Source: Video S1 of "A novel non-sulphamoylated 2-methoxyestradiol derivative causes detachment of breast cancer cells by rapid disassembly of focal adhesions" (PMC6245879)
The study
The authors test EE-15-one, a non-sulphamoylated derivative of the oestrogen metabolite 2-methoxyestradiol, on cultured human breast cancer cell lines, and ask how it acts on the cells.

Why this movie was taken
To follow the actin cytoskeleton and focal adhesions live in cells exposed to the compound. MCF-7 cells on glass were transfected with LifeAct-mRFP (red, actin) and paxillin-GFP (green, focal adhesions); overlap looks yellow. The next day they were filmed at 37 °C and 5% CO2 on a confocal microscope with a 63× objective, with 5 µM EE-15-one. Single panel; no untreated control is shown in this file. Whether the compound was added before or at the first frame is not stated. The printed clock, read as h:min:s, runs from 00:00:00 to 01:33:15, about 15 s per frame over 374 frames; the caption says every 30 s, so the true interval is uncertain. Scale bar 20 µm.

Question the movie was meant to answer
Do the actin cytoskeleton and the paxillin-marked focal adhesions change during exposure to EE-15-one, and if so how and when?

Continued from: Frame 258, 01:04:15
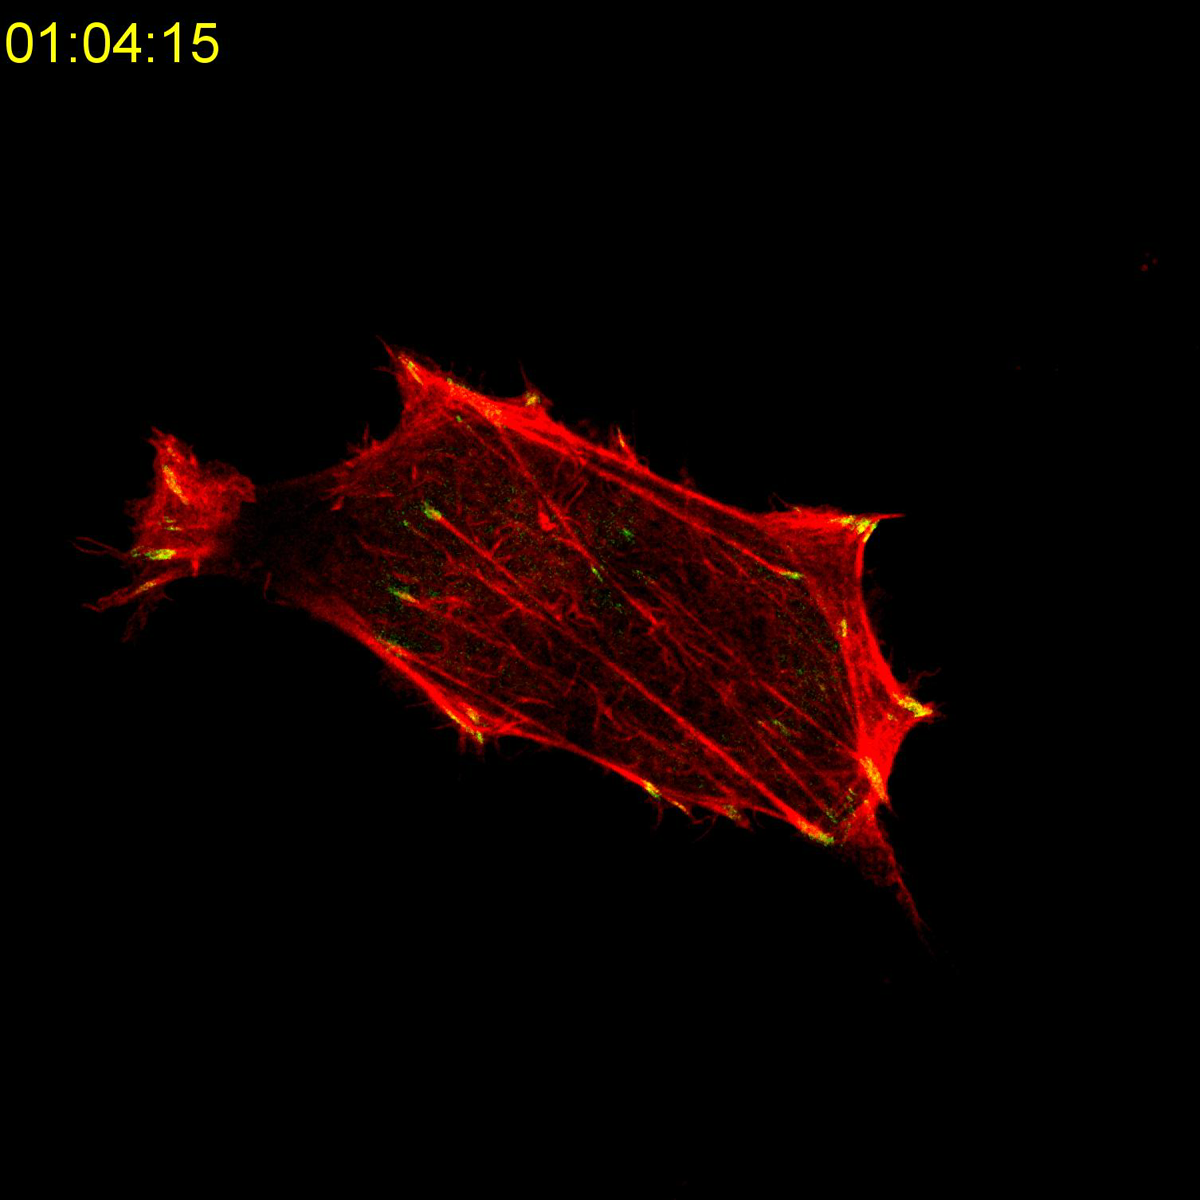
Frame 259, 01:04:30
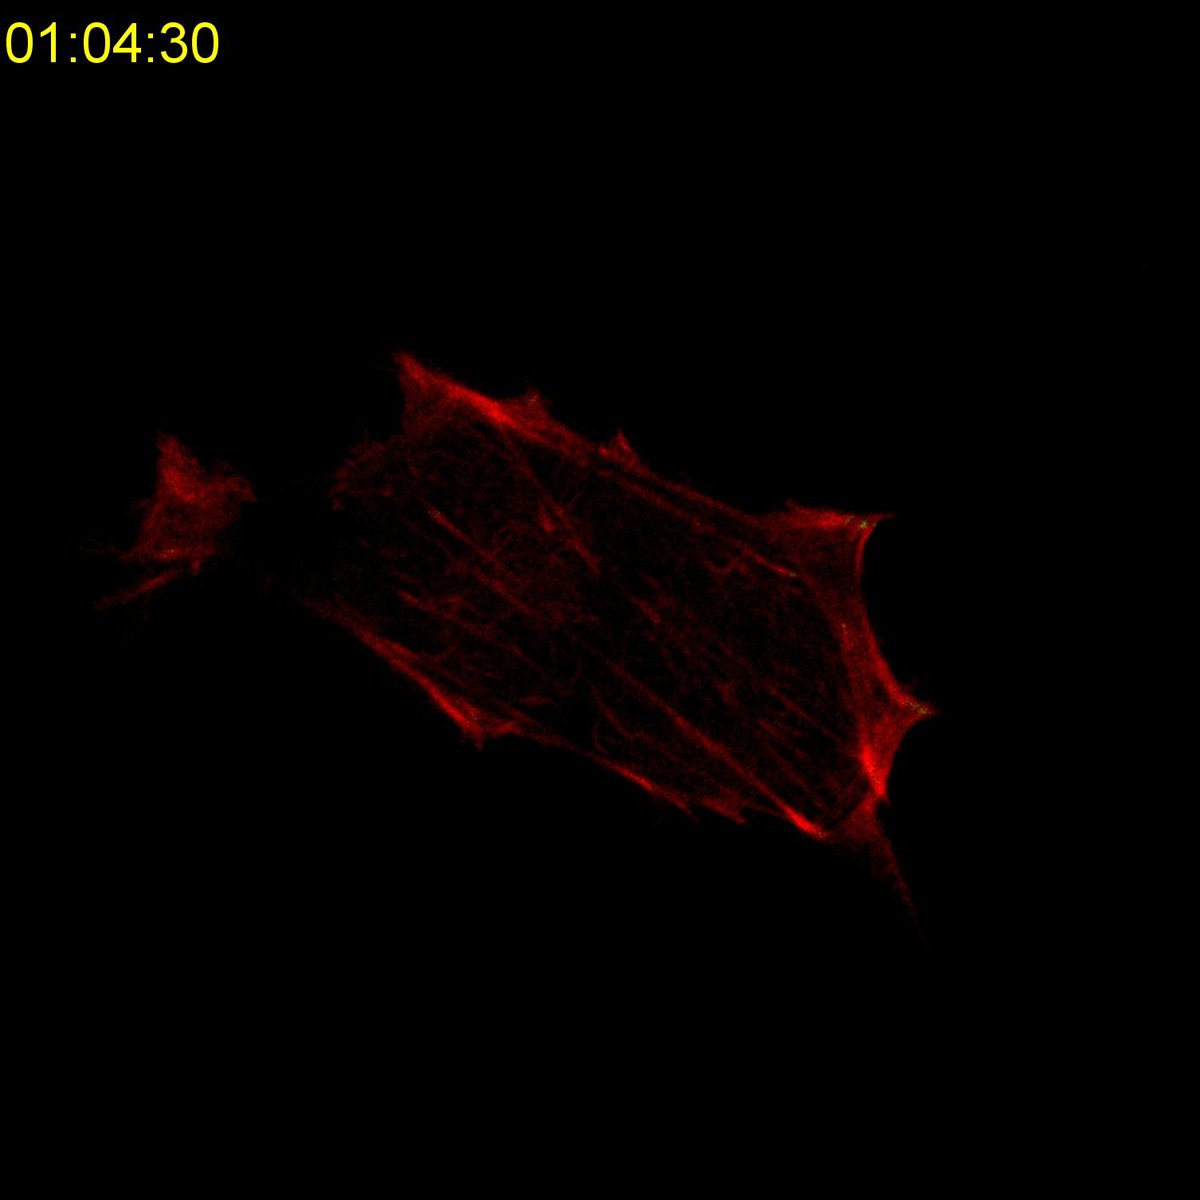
The cell almost certainly keeps its adhesions and tension over these 15 seconds, although paxillin nearly vanishes everywhere except faint specks at a few plaques, including the far upper corner and the protrusion above the tail. If the plaques had really dissolved together, the loaded fibres should have recoiled and the corners collapsed within seconds. Instead, the fibres end at the same sites, the margins keep their inward curves and the tail strand stays extended.

LifeAct dims at the same time, so a focus or detector change is the likely cause. The actin at the fibre ends near the tail stays relatively bright, while the raised neck and fine filopodia drop out, which fits a section slightly below the basal surface. The long interior fibre now looks patchy midway, but at this signal level that neither shows breakage nor tests the suggested fusion. No compound effect can be read from this step.

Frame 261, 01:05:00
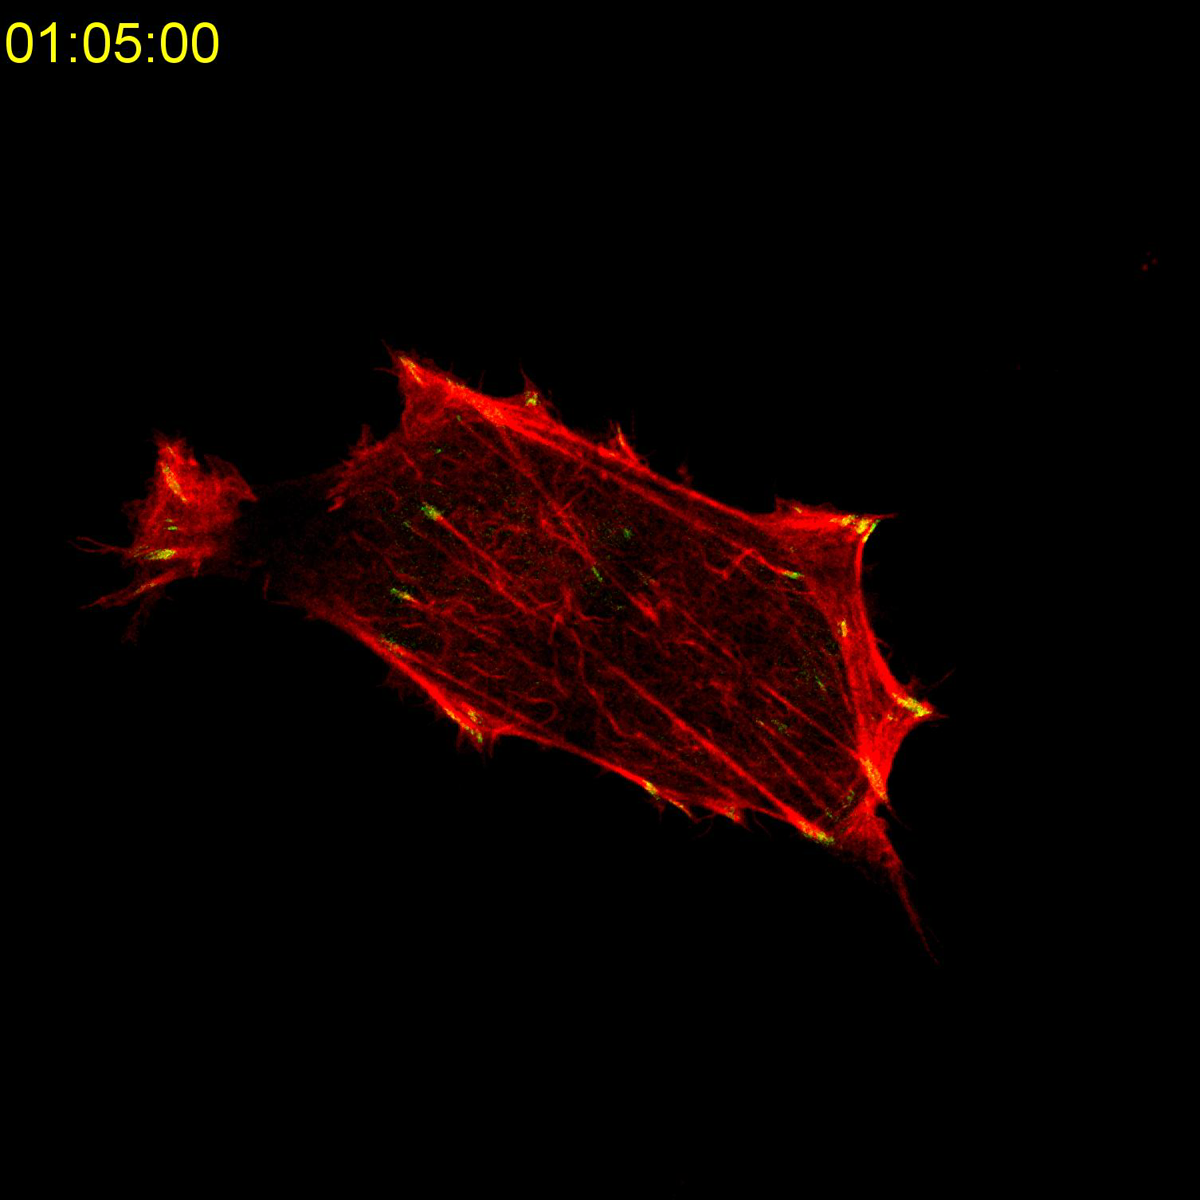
The cell has kept its adhesions through the dim spell. Within 30 seconds, mostly in the last 15, paxillin plaques are detectable again at the corners, beneath the body and in the small anchored end, on the same sites and fibres. Rebuilding so many mature plaques together is implausible, so the focus or detector explanation holds. The neck stays dark and no nuclear shadow appears, so the section is still near the glass. The returning edge filopodia were probably present throughout.

The clearer signal does correct one earlier reading: the long interior fibre now appears as two straight segments, one from a satellite-side plaque and one ending at the tail-side plaque, separated by a gap crossed by curved filaments, so fusion into one cable is not supported. Near the upper corner, a bundle ending at an inner plaque is kinked, perhaps because tension there is low, while the straight fibres and inwardly curved margins suggest the cell as a whole remains under tension. No compound effect can be read from this step.

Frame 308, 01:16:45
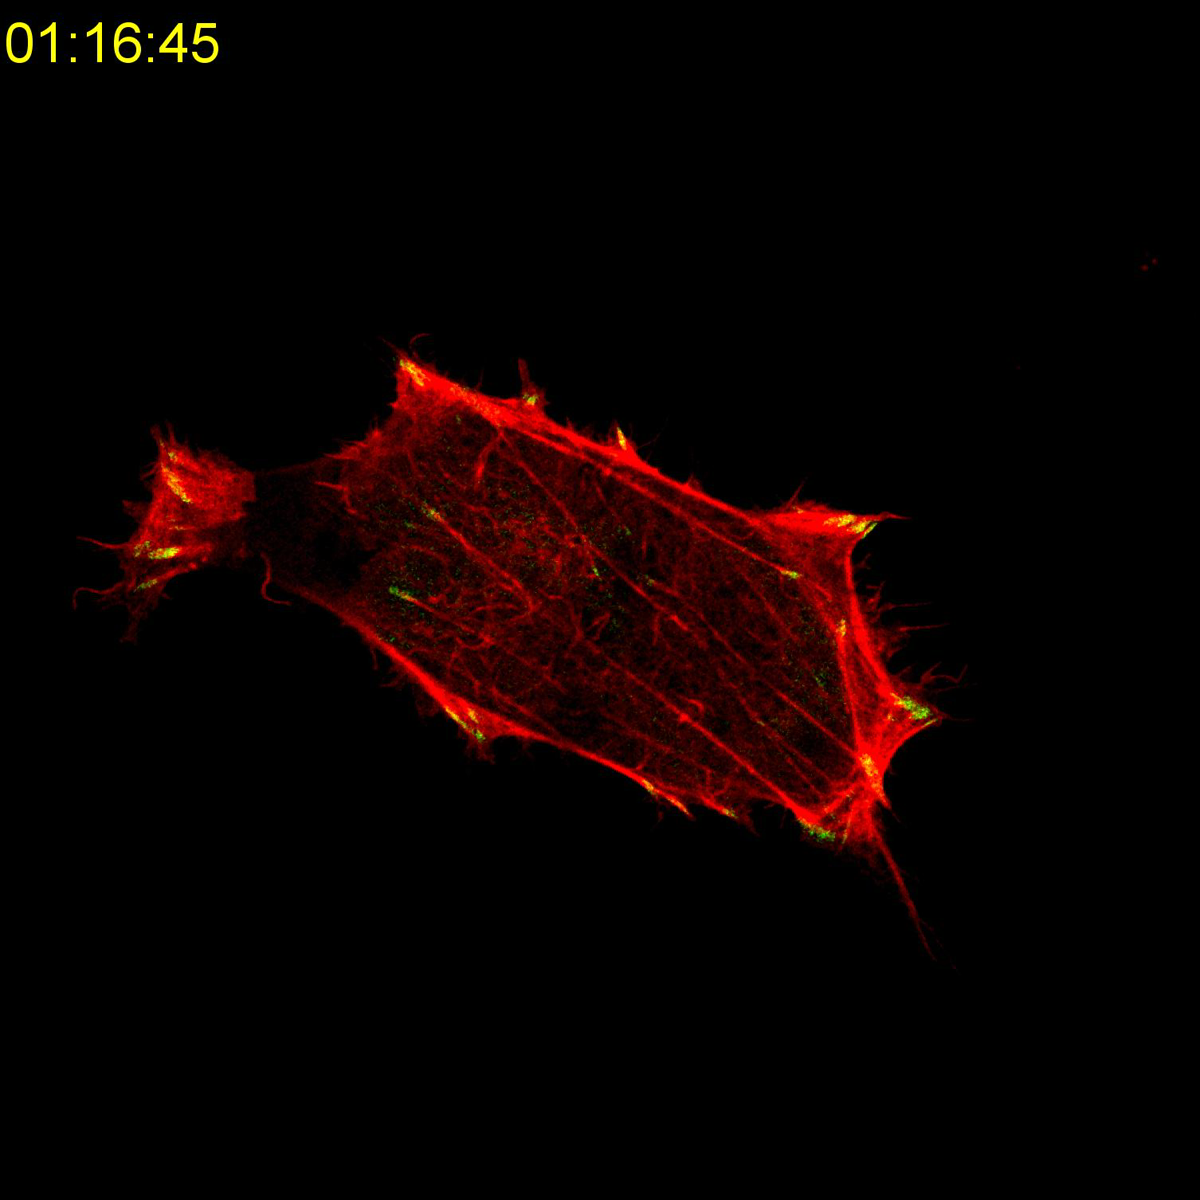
The cell keeps reworking its anchors outward and the actin between them, with little change in its outline. The spur adhesion on the upper margin strengthens about threefold and the young plaque at the upper corner's tip also gains paxillin, while the original plaque behind it remains weak; the far corner and protrusion plaques stay strong. Near the tail, the actin-rich wedge beyond the last plaques narrows while the strand's tip stays close to its site, and bundles between those plaques thicken by the end, as the outer plaque breaks up into a fan of small streaks. Contraction is probably drawing cytoplasm inward and leaving a retraction fibre.

Under the body, short curved filaments rearrange continually. By the end, a straight, thin fibre runs from the upper margin past the central plaque toward the tail, probably by alignment of existing segments. The bundle noted as kinked looks straight by 01:07, so local low tension was brief, or a curved filament overlay it.

Filopodia regrow on the protrusion above the tail from about 01:07, reversing their withdrawal. The satellite's plaques brighten slightly, while inner satellite-side plaques weaken. From about 01:14 a small patch at the base of the neck loses both markers, possibly where the cell lifts off the glass or around a vacuole. Actin assembly and adhesion thus persist after 75 minutes, but without a control the compound's role remains unproven.

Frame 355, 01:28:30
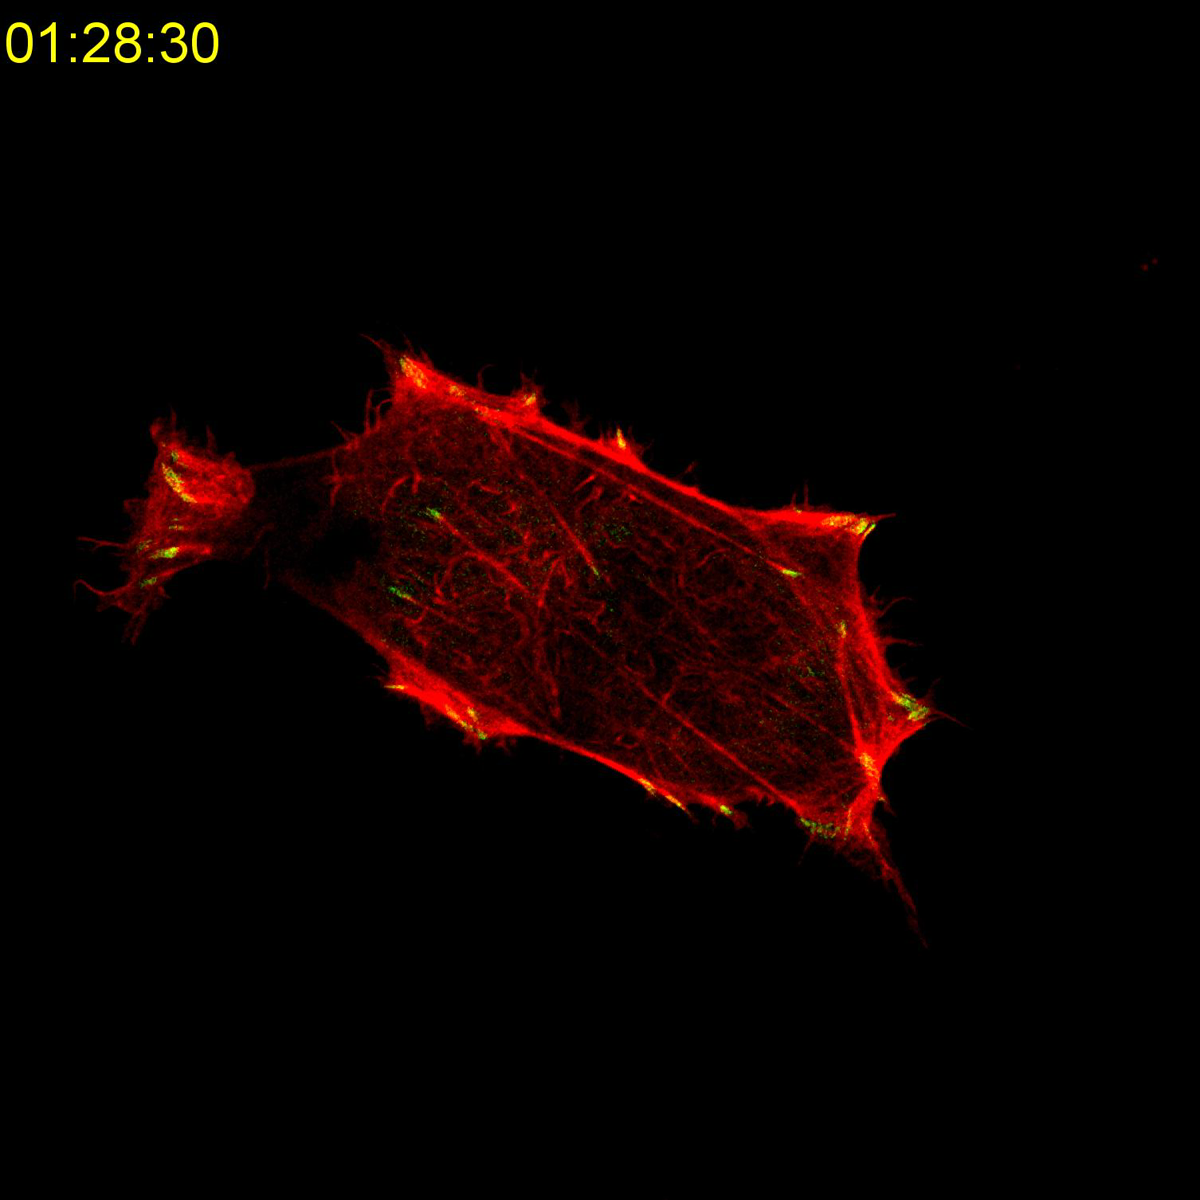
The cell is taking down much of its remaining interior stress-fibre array while adding anchorage at its edge. Several thin fibres running to the tail-side plaques fade, although the thickest and one central segment persist. The central plaque keeps its upper fibre, but the stretch beyond it toward the tail is largely lost by about 01:22, so the continuous fibre noted at 01:16:45 was short-lived. Curved filaments keep rearranging in the cleared area, perhaps using actin freed from the fibres.

On the lower margin, actin spreads toward the satellite from about 01:21–01:22 and forms a small point, with a paxillin streak at its tip by about 01:25, so an adhesion assembles within minutes of the edge advancing. At the tail, anchorage is exchanged: the outer fan of plaques weakens while two radial paxillin streaks strengthen at the strand's base. The strand's visible end shortens by about 3–4 µm and bends late in the interval, suggesting locally reduced tension or loosening of its tip. The patch at the neck base refills and then empties of both markers again, so it is not a fixed hole.

Other edge plaques stay loaded and the outline barely changes, so the cell is not collapsing. Fibre loss could reflect the compound or ordinary turnover.

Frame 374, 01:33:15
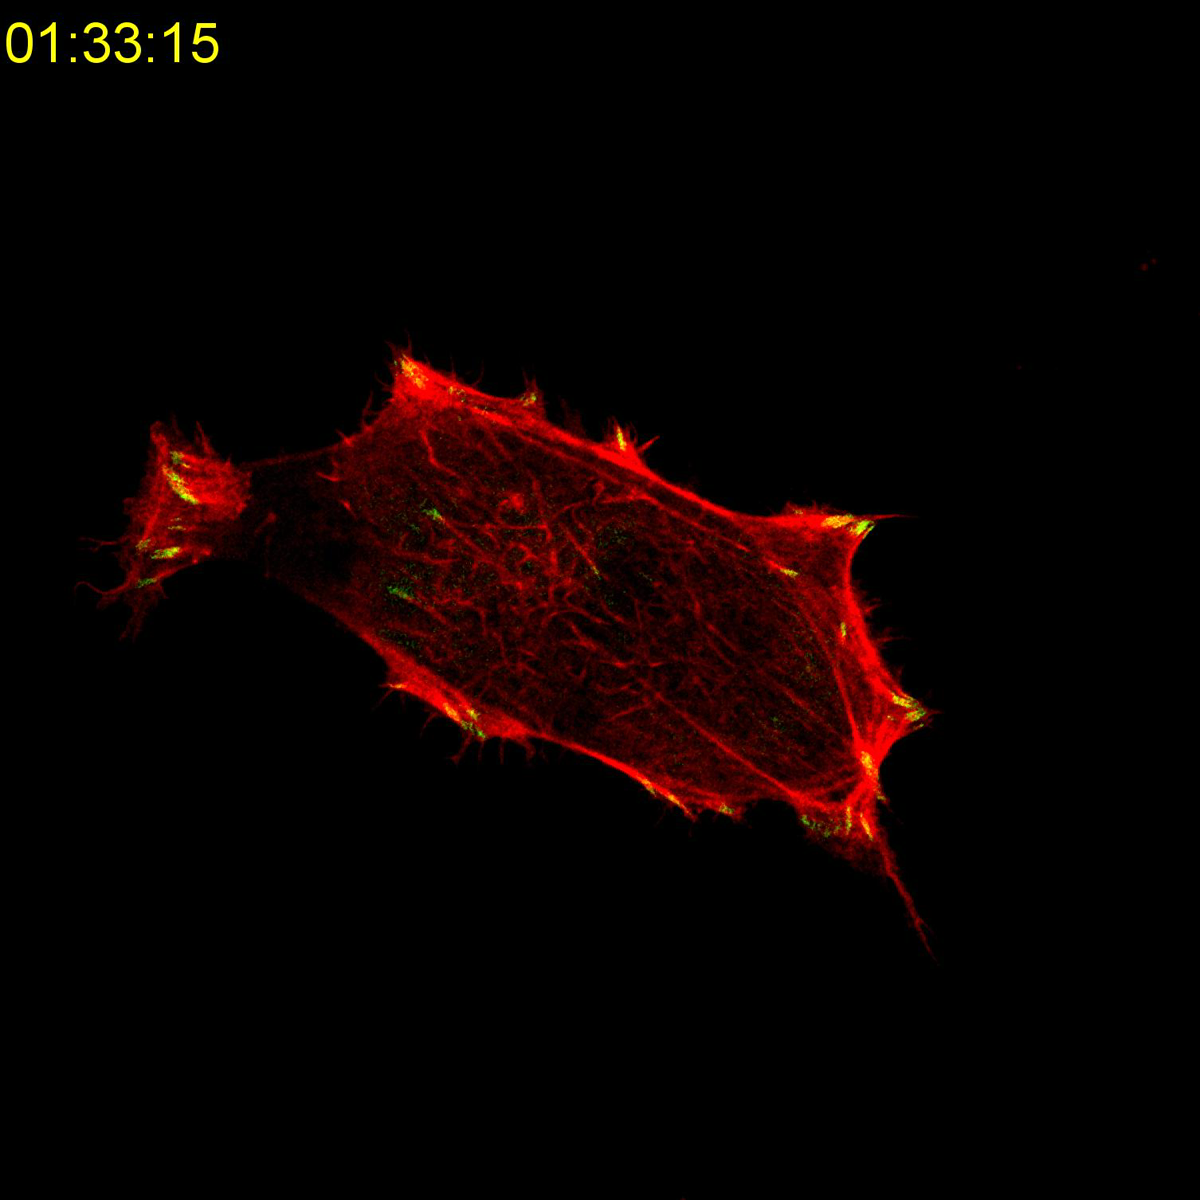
The cell keeps thinning its interior stress fibres while reinforcing the contractile rim that links its corner anchors. The fibre running to the central plaque becomes patchy from about 01:30, and by the end only its lower segment is clear. A satellite-side fibre also fades, mostly in the last 90 s. Curved filaments rearrange among the remnants, while the thick tail-side fibre thins but persists.

Near the tail, an actin bundle gathers into an arc just inside the outer plaques, and the margin there bows inward, probably as actomyosin aligns actin along the edge. The two radial paxillin streaks beyond it roughly double or more, and the tail strand straightens with its visible end about 2 µm farther out, back near its earlier site, so its tip was probably still anchored and the lower tension suggested at 01:28:30 was brief. The emptied patch at the neck base refills with both markers.

Across the film, the anchoring corners survive but their adhesions are exchanged: inner, central and original upper-corner plaques lose most of their paxillin, while outer plaques form or strengthen. Central stress fibres give way to a dynamic curved network. That could reflect EE-15-one altering contractility, but without pre-drug frames or a control it cannot be attributed to the compound.

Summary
This MCF-7 cell anchors to glass through paxillin-marked adhesions loaded by actin stress fibres. At 00:00:00, dense parallel fibres cross the body and end in elongated plaques at both ends and underneath. By 00:20, the tail has lost its small adhesions and thinned to strands, the fibres are sparser, upper-corner and tail plaques have weakened and drawn in by 1–3 µm, and an actin neck bounded by concave bundles has formed toward the satellite. One small lower-margin adhesion disassembles around 00:20–00:23. By 00:44:45, a new protrusion above the tail carries paxillin. After about 00:45, straight fibres progressively give way to short curved filaments, and by 01:04:15 two further edge sites have gained adhesions. By 01:33:15, a curved network fills the body inside a thick actin rim joining the corners.

The cell stays spread, so tension has probably shifted to its perimeter rather than collapsed. The anchoring corners survive, but several original plaques fade and are replaced by others nearby. Abrupt whole-cell brightness steps, including 00:45:30 and 01:04:30, reflect focus or detector changes.

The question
Yes, both systems change during exposure, but the movie only partly answers the question. Interior LifeAct relative to the rim falls by about half by 00:26, partly through focus and saturation, but frames with equal paxillin haze confirm a loss. Straight-fibre alignment holds until about 00:45, then falls steadily to the end. Paxillin at the upper corner and part of the tail-side margin weakens by 00:20; central, inner satellite-side and original upper-corner plaques lose most of theirs after about 00:45. New or stronger plaques appear in the satellite (from 00:31), the protrusion above the tail (from 00:39), the upper corner's tip (from 00:56), an upper-margin spur (from 01:00), the lower margin (by 01:25) and the tail base (from 01:24). The adhesions therefore redistribute outward rather than dissolving together. Bleaching cannot explain opposite changes in one cell, but focus shifts make intensity and exact onset unreliable, and jumps around 00:12 and 00:19 may hide unrecorded time. One cell, no control, no pre-drug frames and a clock that may run at half the true interval mean the changes cannot be attributed to EE-15-one. Microtubules and contractility were not measured.

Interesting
1. The interior fibre array gives way to short, constantly rearranging curved filaments. They appear basal, so actin freed from fibres may rebuild into a low-tension network; in other cells, fibres that lose tension are disassembled by ADF/cofilin [PMC4714978]. I am confident of the change, but not of its source. Photoconvertible actin with TIRF, plus myosin light-chain staining and an untreated control, would test this.

2. Central fibres and adhesions are lost while the rim and edge adhesions persist. Microtubule loss in another breast cancer line activates RhoA and rounds many cells within about 30 minutes [PMC7399486], which is not seen here. In fibroblasts, central fibres need Rho-kinase while peripheral ones depend mainly on myosin light-chain kinase [PMC5694213], so reduced central Rho-kinase activity would fit better than a general rise in contractility. I am fairly confident of the pattern, not of the cause. A RhoA biosensor, tubulin imaging and traction-force microscopy with a vehicle control would test it.

3. The satellite is joined to the body by a largely raised neck, seen best at 00:45:30, which gained actin between 00:12:45 and 00:20:00, and several of its adhesions are stronger at the end. It may be this cell's own end, anchored separately. I am moderately confident. A membrane-dye z-stack would test continuity, and photobleaching would test protein exchange through the neck.

